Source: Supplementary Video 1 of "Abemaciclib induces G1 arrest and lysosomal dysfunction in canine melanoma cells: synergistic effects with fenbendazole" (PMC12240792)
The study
The authors treat cultured canine melanoma cell lines (CMeC1, KMeC, LMeC, UCDK9M4, UCDK9M5) with abemaciclib, an inhibitor of the cell cycle kinases CDK4/6, and examine growth, cell cycle, cell shape and the cytoplasm.

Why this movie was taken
It accompanies the part of the study on the round cytoplasmic compartments that the paper calls vacuoles. It is a single close-up view of cultured cells in transmitted light, apparently phase contrast, with no fluorescent marker visible; colours are not reporters. The cells are presumably abemaciclib-treated canine melanoma cells, but the cell line, dose and treatment time are not stated for this movie. No untreated control is shown alongside. No clock or scale bar is visible, and the frame interval and playback speed are not given; many of the 379 frames are repeats (about 219 distinct).

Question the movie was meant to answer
What do the vacuoles and their interiors look like in living cells, and what, if anything, changes over time?

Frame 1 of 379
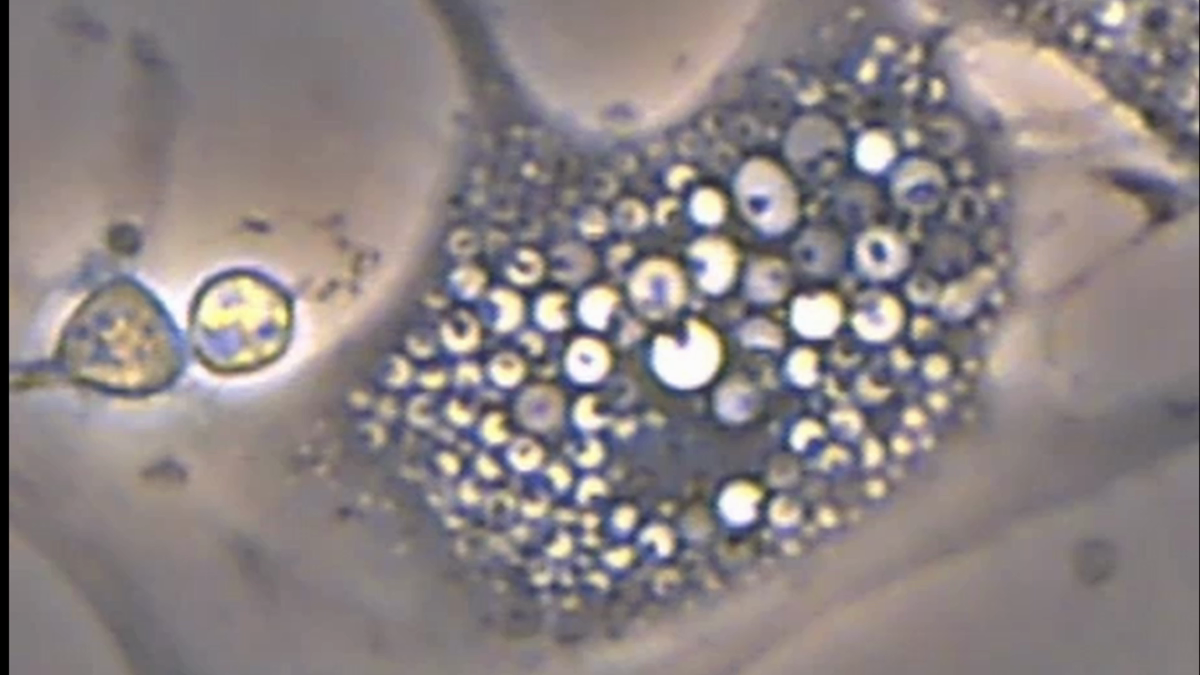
The cell in view is a large, flattened cultured cell, presumably a canine melanoma cell given abemaciclib, with its cytoplasm crowded by round vacuoles. Normally CDK4/6 with cyclin D phosphorylates Rb and lets cells enter S phase; blocking these kinases holds Rb-competent cells in G1, where they can keep growing without dividing. Vacuolation probably has a separate origin: in breast cancer cells abemaciclib vacuolates cells with or without Rb, and palbociclib does not (PMC5546433). Abemaciclib is a weak base, and such drugs become protonated and trapped in acidic lysosomes, which can draw in water and swell them. Palbociclib is trapped too (PMC6756094), so trapping alone may not suffice; off-target loss of PIKfyve, which limits lysosome size, has also been proposed (PMC11001778). Macropinosomes or swollen endosomes could look similar here, since no marker identifies the membrane.

The vacuoles are already well developed, with the largest in the cell's interior and many small ones toward its margins, as expected if small compartments swell and fuse, though one frame cannot show that. Their bright lumens suggest watery fluid of lower refractive index than cytoplasm. Many hold a dark, denser body, central in some and against the membrane in others, perhaps undigested material, membrane whorls or melanin. The cell is still spread and its outline appears intact, so it has not obviously collapsed. A neighbour is also vacuolated. Of two small, compact cells nearby, one is round and may be detaching or dying, while the other is angular and still has a thin process. The movie can now test whether the dense bodies move freely and whether vacuoles fuse.

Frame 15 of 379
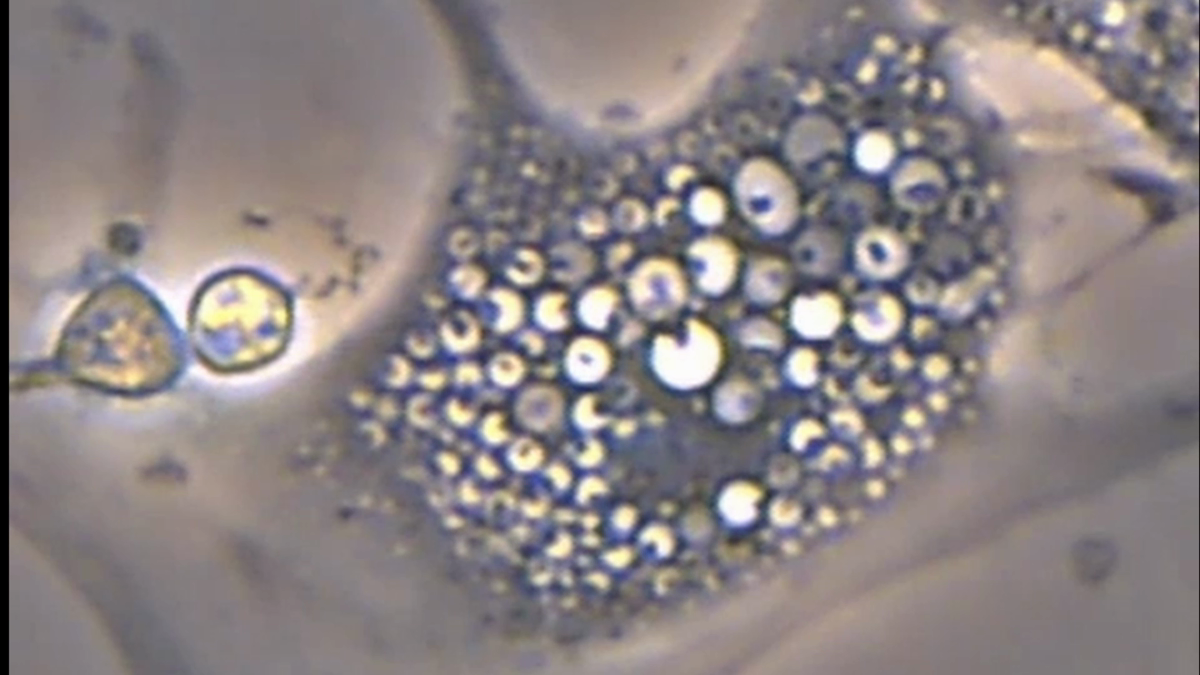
The vacuoles hold steady over this short interval. The large ones keep their size, shape and neighbours, and none visibly fuses, divides or empties, so swelling and fusion, if they are still going on, are too slow or too rare to catch here. The crowded cytoplasm probably hems each vacuole in, although real time is unknown and the interval may be only a moment.

The dark inclusions also stay close to their starting sides: the largest vacuole keeps its body against the same part of its membrane, and the oval one keeps its small body off-centre, with only a slight slide and turn. This gives no sign yet of inclusions roaming freely through the fluid, but it cannot tell membrane attachment from slow movement. The cell margin and the two small neighbours, one round and one angular, are unchanged too, with no blebbing or retraction to suggest that the vacuolated cell is dying now.

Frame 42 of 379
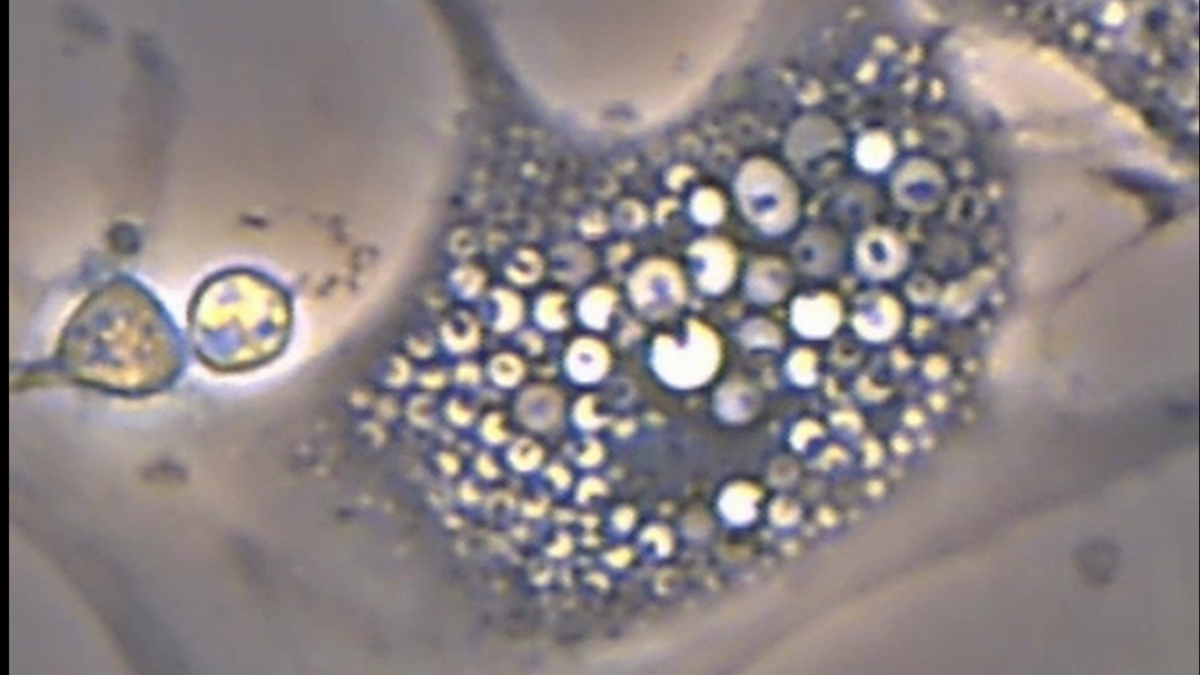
The vacuoles still hold their places, but a dense body inside one of them now clearly moves on its own. In the oval vacuole the small body turns until it is nearly level, tilts back again, and slides toward the middle by about a twelfth of the vacuole's width. The surrounding membrane stays put, so drift of the whole cell does not explain this. It is probably thermal (Brownian) jostling of loose or loosely tethered material in a watery lumen, although slight focus shifts could also alter a body's apparent shape.

Other contents are quieter. In a rounder vacuole near the cell's upper margin the broad dark body stays a level band and shifts only slightly sideways, and the body in the largest vacuole keeps its place against the membrane, as if attached or pressed there. Contents may therefore differ in how freely they move. This slightly weakens my earlier impression that the inclusions were static. I see no fusion, swelling or emptying, and the cell's margin remains spread and intact.

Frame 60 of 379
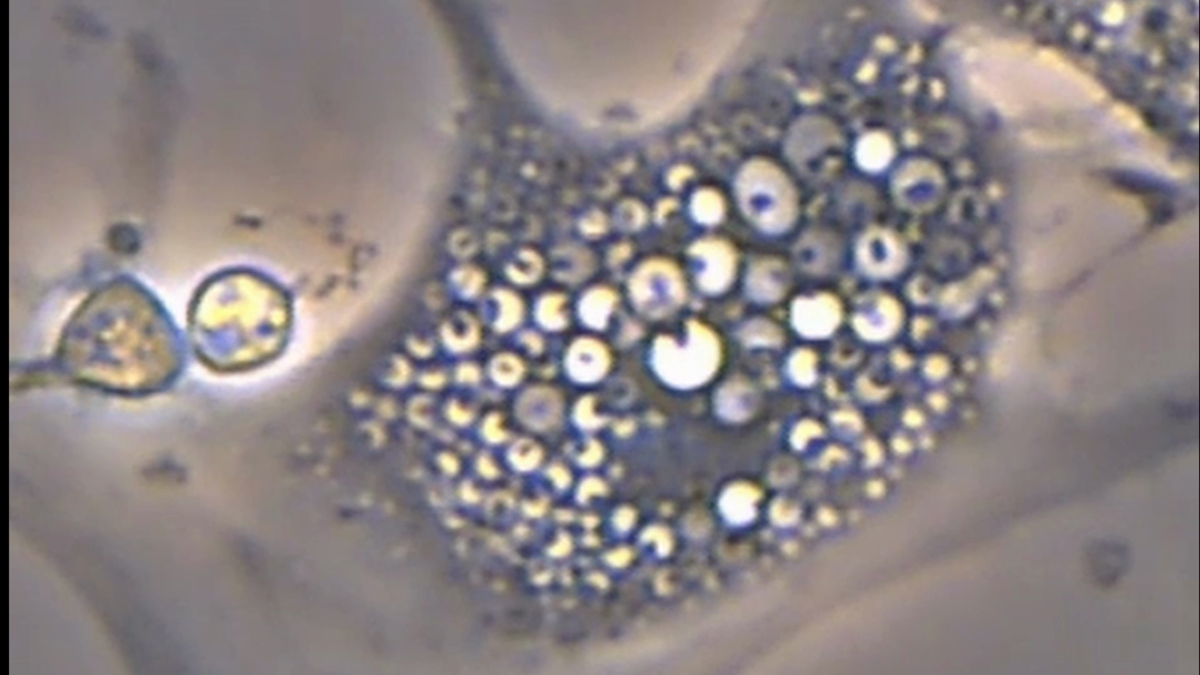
The cell keeps its vacuoles in place while some of the material inside them continues to move slightly. In the oval vacuole, the dense body slides back about as far as it had moved toward the middle, changing tilt, and does not cross the lumen. That fits thermal jostling of material that is loosely tethered or sitting in a viscous or crowded lumen better than free diffusion through water, though a small focus change could mimic part of it. The largest vacuole's body still stays against its membrane.

Outside the cell, by contrast, a loose particle shifts noticeably and a small rod-like speck near the round neighbour drifts a little. Time is therefore passing, and the vacuoles' stillness probably reflects confinement by their neighbours and the cytoplasm. None of the vacuoles I can follow fuses, swells or empties, and the cell stays spread. The movie so far shows a persistent vacuolated state with small internal motions, but not how the vacuoles formed.

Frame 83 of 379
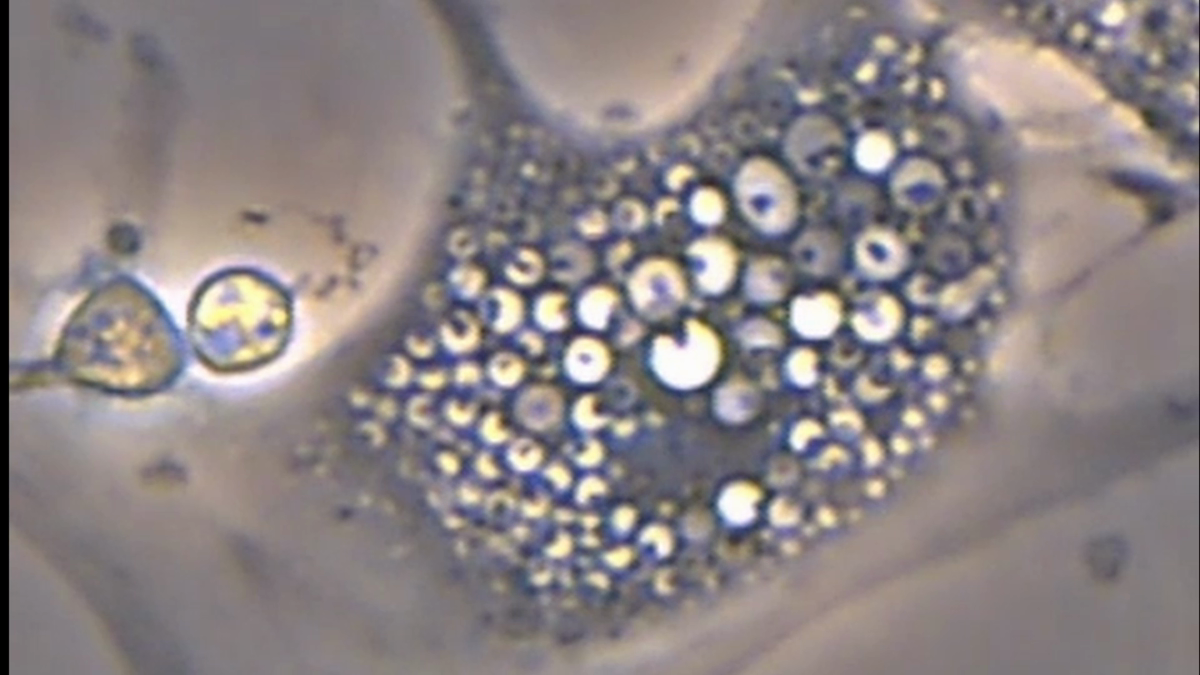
The vacuolated cell stays in the same state, with vacuoles holding their size and neighbours while some of their contents continue to move. In the oval vacuole the dense body changes tilt but ends close to where it began, off-centre and without crossing the lumen, as confined thermal motion would leave it. The central body in the bright vacuole on the far side of the largest one turns by about 30 degrees in place. In a pale vacuole near the upper margin, a dark body lying at the wall that faces the cell's interior starts to edge inward, leaving that wall. Focus could contribute to each of these. The largest vacuole's inclusion again keeps its place against the membrane, so it is probably attached or wedged there.

The small round neighbour keeps its main dark patches in the same arrangement, so I see no large-scale flow inside it, and this cannot show whether that cell is alive. I see no fusion, emptying or membrane blebbing in the large cell, so the vacuoles behave as persistent compartments over this interval.

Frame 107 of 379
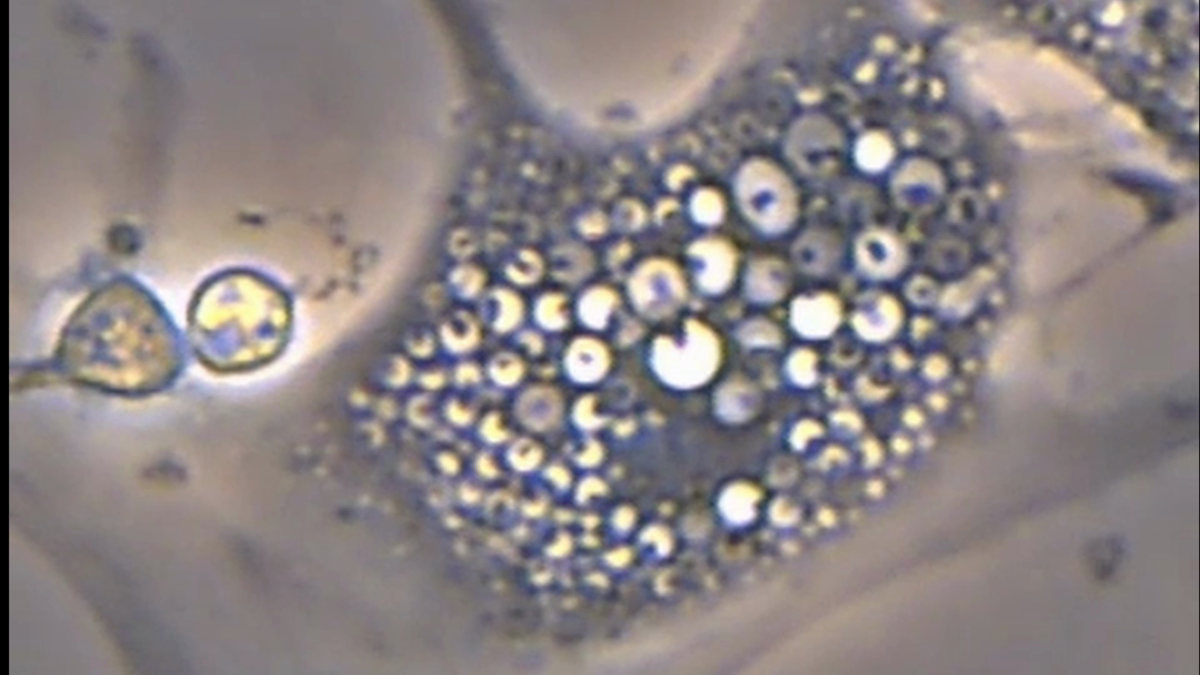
The vacuolated cell remains in its steady state, with its contents making local movements while the vacuoles keep their size and neighbours. In the oval vacuole the dense body shifts slightly toward the cell margin and changes tilt. In the round vacuole near the upper margin the movement is larger: its dark band thickens and comes to lie closer to the wall facing the cell's interior, so that body is loose too, or is tilting in depth. In the pale vacuole nearby, the body lifting off the wall edges a little further inward. Near the side away from the small neighbours, a few small vacuoles show their rim and inner body more clearly, more likely through slight movement in depth or turning of the contents than new formation.

The vacuole-poor patch beneath the largest vacuole persists and is probably the nucleus, or the cytoplasm over it, with vacuoles packed around it. Without a DNA stain this is a guess. The largest vacuole's inclusion again stays put, supporting attachment or wedging. No fusion, emptying or blebbing is visible, so the cell tolerates this crowding for now.

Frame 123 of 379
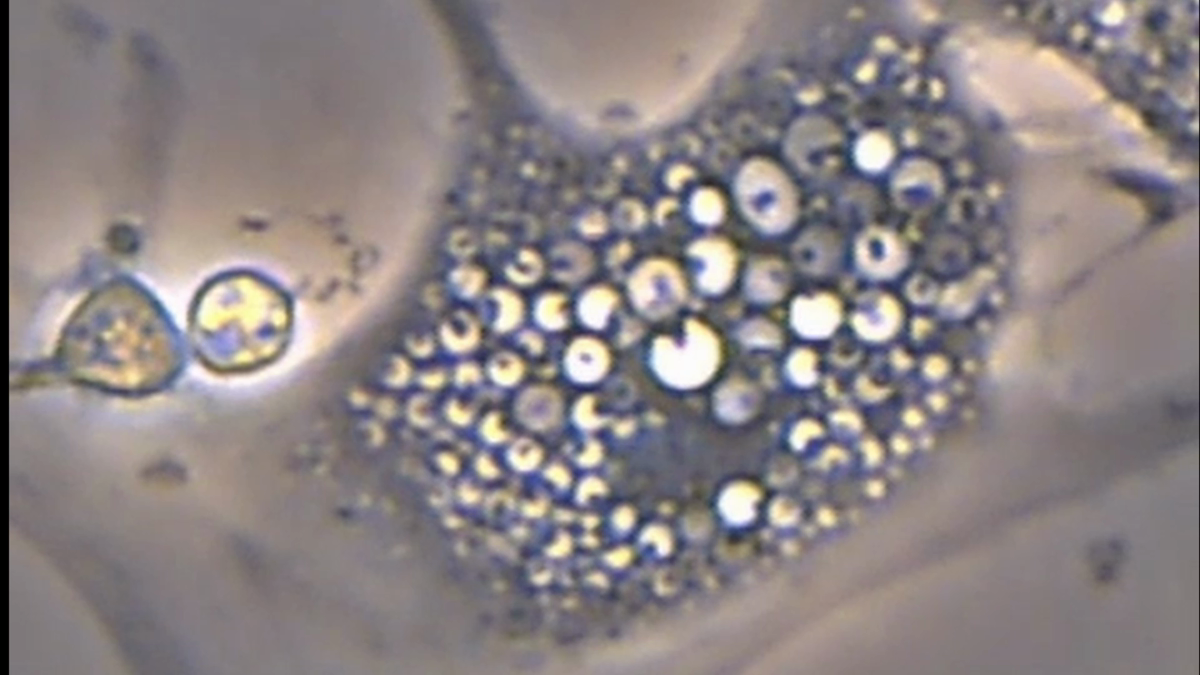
The vacuolated cell changes little over this short interval. Its vacuoles keep their size and neighbours, and the dense bodies in the oval vacuole and the one near the upper margin make only slight shifts, consistent with the confined jostling already described. The clearest movement is in the bright vacuole beyond the largest one, whose central body turns by about 20 degrees toward upright while its membrane stays put. The largest vacuole's inclusion stays against its membrane.

Many of the smaller vacuoles also hold their crescent shape, each with a dark notch that keeps its side over this interval. The notches face different ways in different vacuoles, so one-sided optical shading is unlikely to explain them all. They are more likely dense contents lying against the membrane, although pressure or overlap from a neighbouring vacuole could also produce a notch. If they are contents, material at the wall is common here, but so short an interval cannot show whether it is attached or only slow. The cell's outline remains spread, with no blebbing, and the small round neighbour is likewise intact.

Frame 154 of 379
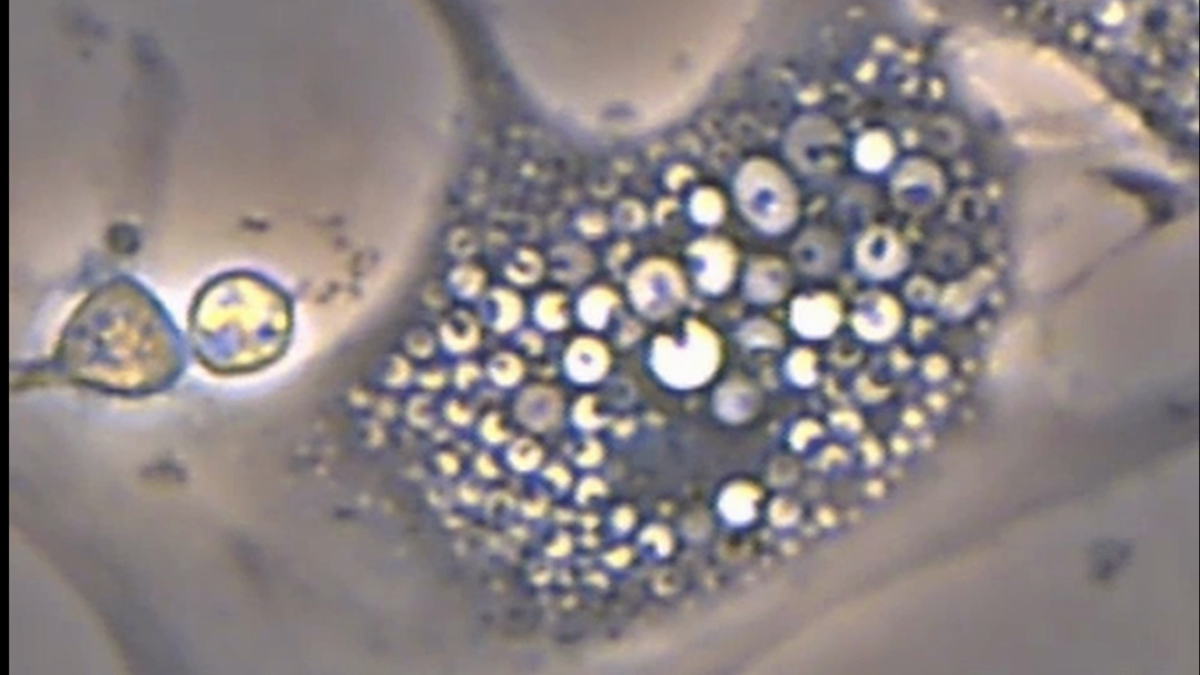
The vacuoles remain a stable population, still without fusion, swelling or emptying that I can see, while mobile contents move. In the oval vacuole the dense body changes outline and steepens its tilt around much the same off-centre spot. The central body in the bright vacuole beyond the largest one turns by another 30 degrees or so, past upright. The pale vacuole near the upper margin changes most: its dark body keeps moving inward from the wall facing the cell's interior, one way so far. A slow random walk of a loose body could do this, as could a tethered body swinging or a shift in depth. The largest vacuole's inclusion keeps its place at the membrane, and the dark patches in the small round neighbour keep their arrangement.

The vacuoles also keep their individual brightness: pale ones stay pale beside very bright ones, and none visibly converts. That difference probably reflects depth in the cell or how concentrated the lumen is, which phase contrast cannot separate. If it is content, neighbouring vacuoles are not visibly mixing over this interval, as expected of compartments with separate, intact membranes. The large cell stays spread without blebbing.

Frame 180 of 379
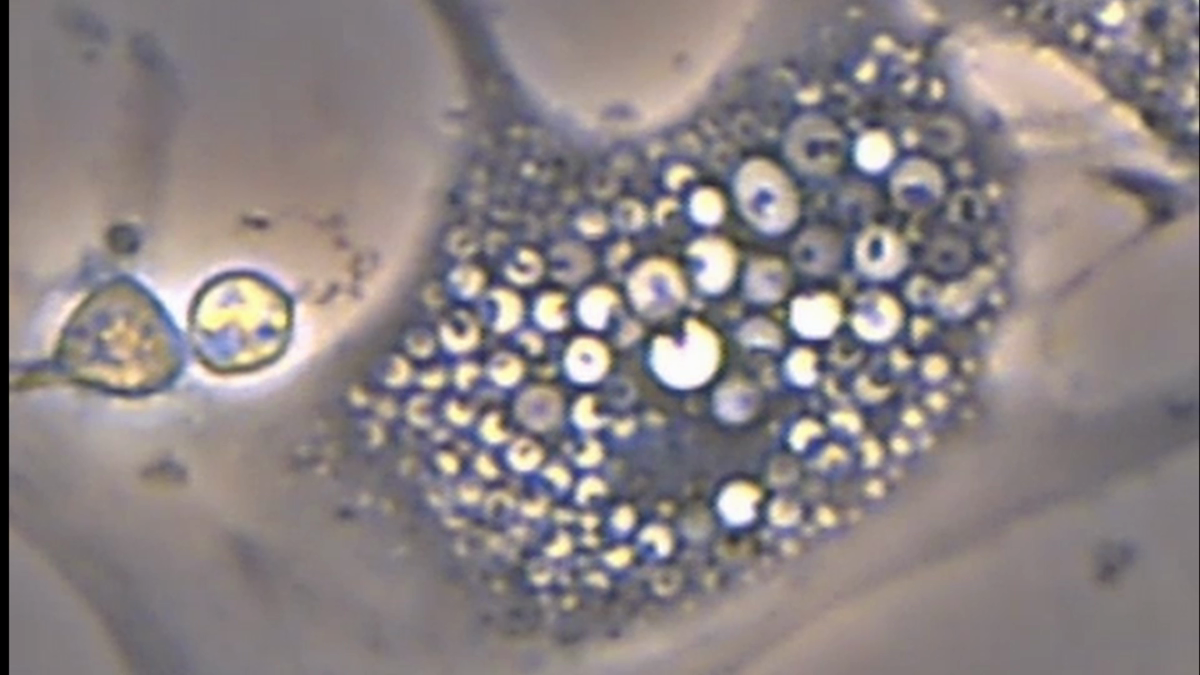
The vacuolated cell stays in its steady state, with only its loose contents moving. In the oval vacuole the dense body changes tilt and outline back and forth and ends near the same off-centre spot, so over this interval it has no net direction and still fits confined thermal jostling. The pale vacuole's dark body, by contrast, continues one way and now lies near the middle of the lumen, so it was not fixed to the wall it started on. The largest vacuole's inclusion again holds its place against the membrane.

The oval vacuole itself stays elongated throughout, while most others are round. A freely suspended vacuole with a taut membrane would be expected to round up, so this one is probably squeezed by its surroundings or has slack membrane and is not maximally swollen. None of the vacuoles I can follow fuses, grows or empties. The movie may simply be too brief to show growth: particle jostling takes seconds or less, whereas abemaciclib vacuoles in breast cancer cells were apparent within 6 hours (PMC5546433). The large cell stays spread, without blebbing.

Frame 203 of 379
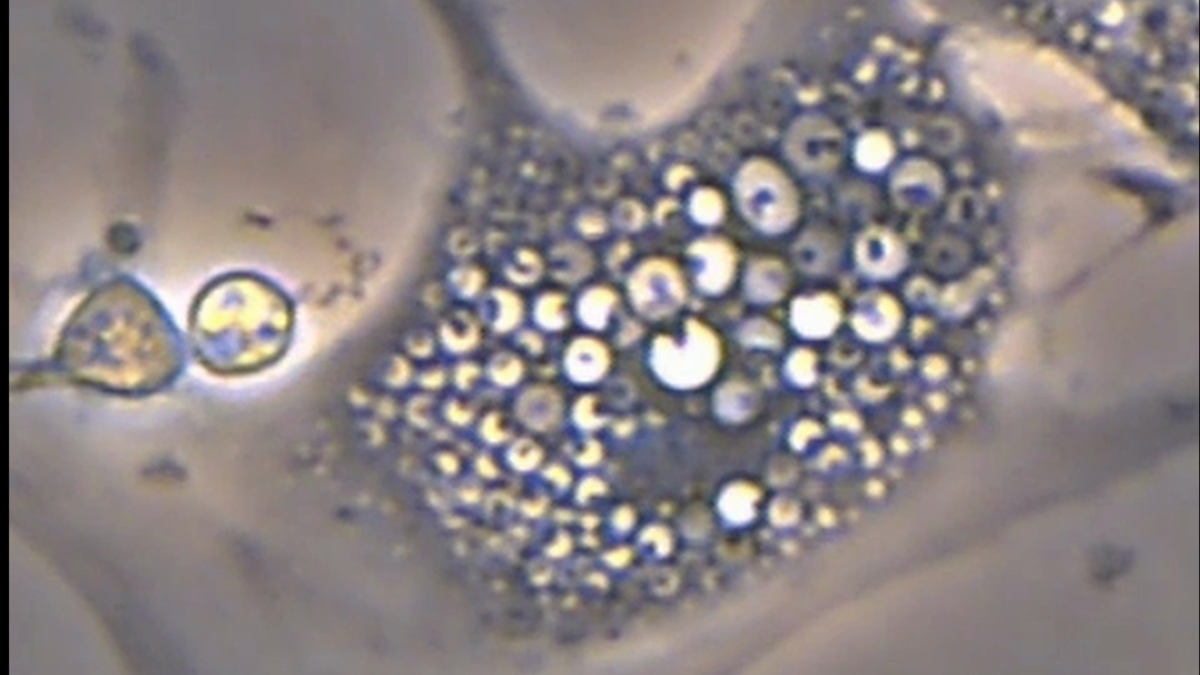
The vacuolated cell stays in its steady state, and its vacuoles remain separate even where they are packed side by side. Two large bright ones lie almost in contact to one side of the largest vacuole, yet keep their own outlines and contents. Fusion of late endosomes or lysosomes needs tethering factors and SNARE proteins as well as closeness, so crowding alone need not merge them. A thin layer of cytoplasm may also separate them, or they may lie at different depths.

The dense body in the oval vacuole again changes outline slightly around its usual spot, while the largest vacuole's inclusion holds its place at the membrane. In the pale vacuole near the upper margin the dark body completes its move from the wall to mid-lumen, about a quarter of the vacuole's diameter in all, and then stops advancing, with a dark strand between it and the side wall. The strand could be a tether or part of the same material. The small round neighbour keeps its main dark patches in place. The large cell stays spread, without blebbing.

